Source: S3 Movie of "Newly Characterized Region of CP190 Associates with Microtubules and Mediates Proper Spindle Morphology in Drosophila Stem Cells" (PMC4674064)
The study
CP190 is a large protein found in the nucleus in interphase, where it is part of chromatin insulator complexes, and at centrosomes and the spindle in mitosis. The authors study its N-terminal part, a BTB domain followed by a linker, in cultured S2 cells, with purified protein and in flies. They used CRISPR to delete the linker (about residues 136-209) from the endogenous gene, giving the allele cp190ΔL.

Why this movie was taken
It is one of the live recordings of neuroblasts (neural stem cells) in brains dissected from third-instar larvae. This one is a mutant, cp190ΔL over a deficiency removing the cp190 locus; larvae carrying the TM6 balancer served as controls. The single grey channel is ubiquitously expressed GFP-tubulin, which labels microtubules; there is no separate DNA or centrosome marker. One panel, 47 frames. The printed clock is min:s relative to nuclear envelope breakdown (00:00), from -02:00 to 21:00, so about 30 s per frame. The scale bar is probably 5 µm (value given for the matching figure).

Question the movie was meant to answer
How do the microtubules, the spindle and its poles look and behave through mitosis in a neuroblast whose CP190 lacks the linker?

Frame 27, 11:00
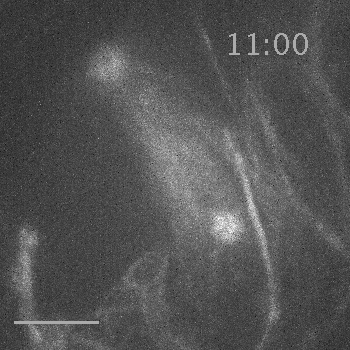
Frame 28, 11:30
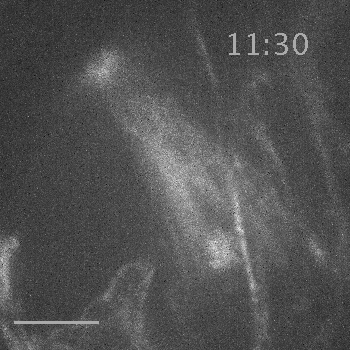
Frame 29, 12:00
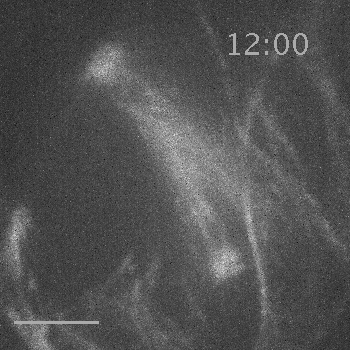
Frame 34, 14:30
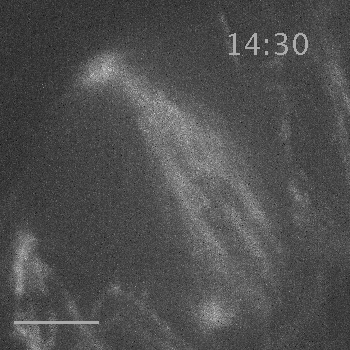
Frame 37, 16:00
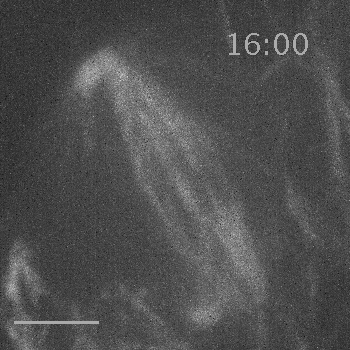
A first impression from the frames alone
A centrosome that was joined to its half-spindle separates from it as the spindle lengthens, then is partly re-reached by fibres. Seen: at 09:30 to 10:30 the spindle body abuts the bright aster. From 11:00 to 12:00 the densest streak runs beside it and thins. By 13:00 to 14:30 several parallel bundles stop in a blunt front about 2 to 3 µm short of a single round core. By 15:00 to 16:00 inner fibres and haze reach close to it again. Inference: attachment formed and then gave way while the aster kept moving outward, so the weak property may be load-bearing linkage rather than nucleation, capture or centrosome integrity. Loss under load followed by partial recovery is a more specific defect than 'detached centrosome'. Known: asp mutants show unfocused poles with detached centrosomes, so a shared minus-end tethering pathway is plausible. Fibres above or below the plane could still bridge the gap.

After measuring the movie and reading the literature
Spindle fibres briefly fall short of their pole
In one filmed fly neural stem cell lacking part of the protein CP190, the spindle fibres appeared to end about 2 to 3.5 µm short of each pole for about two minutes and then reach it again, but a shallower gap also appeared at one pole of the single control cell, and whether pulling, weak attachment or focus caused it cannot be told.

The decisive tests cannot be run: there is no depth series, centrosome marker or force perturbation. What follows concerns one mutant cell, compared with one other mutant and one control.

In that cell the fibres do appear to part from the mobile centrosome and return. They abut it at 10:00-11:00; the brightest continuous path to it then falls to 0.38 of spindle brightness at 13:00 and returns to 0.84 at 16:00. The nearest fibre signal lies 3.1-3.5 µm away at 12:30-13:00 and about 2 µm away until 14:30. Several bundles visibly stop short of a compact pole. The gap is dim rather than empty. The other pole shows the same dip, 0.38 at 11:30, and also recovers. Thus 2 of 2 poles of this cell behave so.

The wider count is against a clean mutant effect. In the second mutant, 1 of 2 poles dips below 0.6. In the control, 1 of 2 poles also does, to 0.51 with a gap of up to 1.8 µm. Moreover, the bridge follows pole brightness at all five poles tested, control included (rho 0.64-0.87), as focus changes would produce. In favour of a real component, at matched pole brightness S3 still reaches 0.38 where the control stays at 0.71-0.87, though on only four control frames.

The load-yield idea is neither shown nor excluded. The lower bridge falls most while the spindle lengthens fastest (rho -0.75), which favours it, but the upper pole's change does not follow lengthening (rho -0.14), and trends in one cell cannot separate load from assembly time. A pole that stands still may still be under tension. Early 'attachment' may itself be overlap of aster glow and haze. The half-spindle shifts about 1.4 µm sideways as the gap opens, which leads me to favour poor coupling of a bowed, broad half-spindle, at about even odds, with focus contributing.

The source paper already reports centrosome detachment after spindle formation from this movie, marks both poles in Fig 8C, and proposes a role in centrosome attachment. It gives no detachment frequency, kinetics or recovery. Figure and movie clocks for this cell appear to differ by about 6.5-7 minutes. The nearest other phenotype is detached centrosomes at unfocused poles in asp neuroblasts.

What remains new is only apparent reversibility in one cell. Its cause and its specificity to the CP190 linker are untested.

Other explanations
1. Load-bearing link that yields (first reader). FOR: contact precedes the gap; lower bridge falls fastest while the spindle lengthens fastest (rho -0.75) and recovers as lengthening stops; the upper gap also falls in the fast-lengthening period, and a pole that stands still can still be under tension, so its stillness does not refute load. AGAINST: upper change in bridge does not follow lengthening (rho -0.14); lower bridge is still 0.83 or more through the fastest movement; both series simply trend in time; prior attachment may be halo overlap. Force not measured. 0.2.
2. Fibres or pole leave the focal plane, no true break. FOR: bridge follows pole brightness at 5 of 5 poles; control dips to 0.51; signal never reaches background; curved spindle. AGAINST: core stays compact; S3 deeper than control at matched brightness. As sole cause 0.27.
3. Outside bundles create apparent early contact. FOR: bright bundle to 12:00. AGAINST: gap recovers by inner bundles after it has gone. As sole cause 0.03.

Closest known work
Nearest: PMC4674064 (opened; source), same cell, detachment after spindle formation and attachment role suggested; left over are only gap size, time course and apparent recovery. PMC10047693 (opened; Asp/ASPM review): asp neuroblasts have unfocused poles and frequently detached centrosomes, which can wander; here each stays at its spindle end. PMC4802056 (passages; CEP215-HSET): full or partial detachment on losing a centrosome-spindle link in vertebrate cells; cites dynein and cnn in flies. PMC6469034 (passages; Patronin): Asp-depleted S2 cells with unfocused poles and detached centrosomes; no transient gap in passages read.

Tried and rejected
Straight-axis profile failed because the spindle bows. Automatic pole tracker was captured by the spindle body. First bridge table misplaced the control upper pole in frame 21; redone. Fibre retreat at 12:00-12:30 not claimed: leading-edge measure contaminated by the outside bundle. My first conclusion that a still upper pole contradicts load was withdrawn: stillness does not exclude tension, and the lower bridge does track lengthening.

